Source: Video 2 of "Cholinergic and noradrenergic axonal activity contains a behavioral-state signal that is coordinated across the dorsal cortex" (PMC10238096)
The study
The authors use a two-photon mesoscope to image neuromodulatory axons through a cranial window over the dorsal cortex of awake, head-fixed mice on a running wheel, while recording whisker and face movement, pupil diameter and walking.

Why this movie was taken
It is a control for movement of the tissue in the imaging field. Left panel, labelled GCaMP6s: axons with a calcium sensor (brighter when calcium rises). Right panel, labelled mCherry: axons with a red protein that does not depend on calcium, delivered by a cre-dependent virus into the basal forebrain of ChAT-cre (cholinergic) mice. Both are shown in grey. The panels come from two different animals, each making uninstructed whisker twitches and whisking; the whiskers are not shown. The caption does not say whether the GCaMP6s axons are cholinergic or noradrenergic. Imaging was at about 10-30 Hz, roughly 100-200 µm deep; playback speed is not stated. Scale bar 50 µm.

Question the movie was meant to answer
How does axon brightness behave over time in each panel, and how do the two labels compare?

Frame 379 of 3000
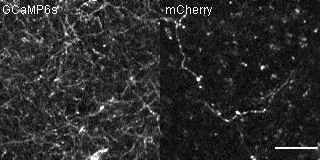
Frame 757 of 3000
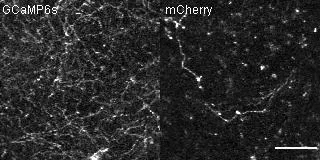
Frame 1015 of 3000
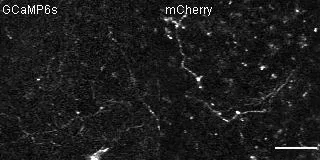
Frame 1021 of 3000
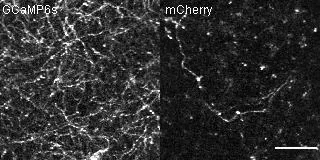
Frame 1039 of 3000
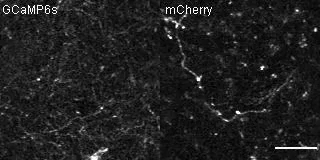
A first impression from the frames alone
Different axons stay lit in different lulls, although surges recruit everything together. Seen: at 257 and 2481 the fork shaft or its beads stand out while the rest is dim. At 514, 1797 and 2823 the long branch is traceable but the fork is almost gone. At 1015, the deepest sampled lull, an oblique fibre and its stretch by the border outlast both, and it returns at 1455, 2185 and 2995. So quiet frames are not one dim copy of the surge pattern. Inference: single axons may fire privately below the shared drive, giving two modes of neuromodulatory output, common bursts and axon-specific sparse firing. Small depth shifts picking out different fibres are the main rival, although the edge structure and the steady varicosity hardly change.

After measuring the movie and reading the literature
Between surges, a few fibres fluctuate separately
Between shared bursts, 2 of 11 traced fibres in one mouse brighten and dim separately from the rest under the strictest test, and several others differ mainly by how recently a burst ended; focus shifts are not excluded and the source paper already describes separate activity on top of a shared signal.

The test that would settle this, a red label in the same axons, is not available; the mCherry panel is another mouse, and no depth record exists. What follows is from 11 traced segments in one field of one animal.

Cholinergic fibres in cortex light up together when a mouse moves its face. The first reader noticed that in the quiet gaps different fibres stay visible and suggested that axons fire privately. I found three layers.

First, fibres differ permanently. The long branch has a bright baseline and small gain; the fork is dim at rest and gains about fourfold. The long branch therefore stands out in most lulls. Several listed frames are weak: 257 is brighter than two thirds of the film, and most fibre scores are below 2.

Second, lulls depend on what came before. In 7 of 11 segments brightness follows recent surges more than rolled controls allow: long, top and left fibres stay up, fork and crown dip. A stricter comparison keeps 4 of 11. Six of the seven agree in sign between movie halves. The reader's contrast of long branch with fork is largely a contrast of recently active with long-quiet moments; once history is included the fork has no coherent residual.

Third, a remainder runs along single fibres. With a narrow mask the two halves covary in 7 of 11 segments, but with a wide mask in only 2 of 11, the long branch and the top fibre. Just one of the three named fibres passes. Those two are nearly independent of each other (0.07), and the effect survives removal of twenty whole-field components. It is not burst-like, is short-lived and vanishes at high brightness for these two. Sparse private firing is not supported; small fibre-specific calcium changes are possible.

The cause is untested. Focus shift is the main rival: puncta hardly change after surges, yet they carry slight excess correlation and are not thin axons. A second rival came from Fig 1-supplement 1G, which shows these very fields and names the ChAT-cre x Ai162 cross. That cross also labels local cholinergic interneurons, which are heterogeneous, so the fibres may not be one class. Video 1 did not reproduce separate behaviour of neighbouring fibres.

The paper already reports a common signal with weaker axon-specific activity, and says its authors could not confirm that the latter is signalling. Only the opposite after-effects of surges in neighbouring fibres were not found in what I read and viewed.

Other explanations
Depth shift, 35% for the remainder, 30% for the history effect. For: opposed groups; axis persists in mid and high frames (map similarity 0.69, 0.41); steady puncta predict it (CV r 0.39, null max 0.19); red/blue pairs at beads after surges. Against: background sites predict it equally (0.43), so the test is not specific; puncta amplitude change after surges is within null (0.086; null mean 0.074, max 0.118), as are two rings, blob and bead pair. 
Mixed cell types, 30% as contributor, untested: Fig 1-supp 1G shows these same two fields and gives ChAT-cre x Ai162, a cross that also labels local VIP-ChAT interneurons. Their activity is heterogeneous and still raised after whisking stops (Fig 5). Which traced fibre is which is unknown. 
Sideways misregistration or neighbouring fibres, 10% for long/top, but the likely reason that 5 of 7 segments fail the wide mask. 
Noise in single frames, 55% for the named-frame list; rejected for long/top. 
Flank subtraction, 15%: haze rises after surges, but the fork also falls in the unsubtracted map. 
Sensor nonlinearity or expression level, 40% for the history effect, untested.

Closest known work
Nearest: PMC10238096 (source, opened): common signal removed, same-axon versus different-axon correlation, weaker heterogeneous component, same caveat. Left as new: only the opposite dependence of neighbouring fibres on recent surges, in one field. 
PMC9170047 (opened by keyword): rat LC units form sparse, largely non-overlapping ensembles; cell-body spikes, not axons. 
PMC10328511 (opened by keyword): LC axon segments in a field are highly correlated and were pooled; contrary emphasis. 
PMC11281783 (opened by keyword): cholinergic axons signal locomotion; no lull analysis found. 
PMC5105162 (keyword search gave no match): pupil-linked activity. 
PMC7318612 (opened by keyword): micron z-shifts change bouton intensity, the artefact rival.

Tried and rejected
Steady puncta as a depth gauge: background sites did as well. First fork trace took a detour and was redrawn. Displaced pseudo-paths: half-half r 0.005 +-0.07, max 0.20. G and mid fibre gave no coherence, so the test can return nothing. Two of five mCherry traces overlap (r 0.63), so about four. Oblique fibre: upper quarter not coherent with the rest, movie halves 0.37/0.07, yet 0.68 in high frames where long and top vanish. Lower-right fibre: history r 0.09, -0.18 in the first half. One crown arm flips sign between halves (+0.06, -0.32). Playback speed unknown, so time constants are in file frames.

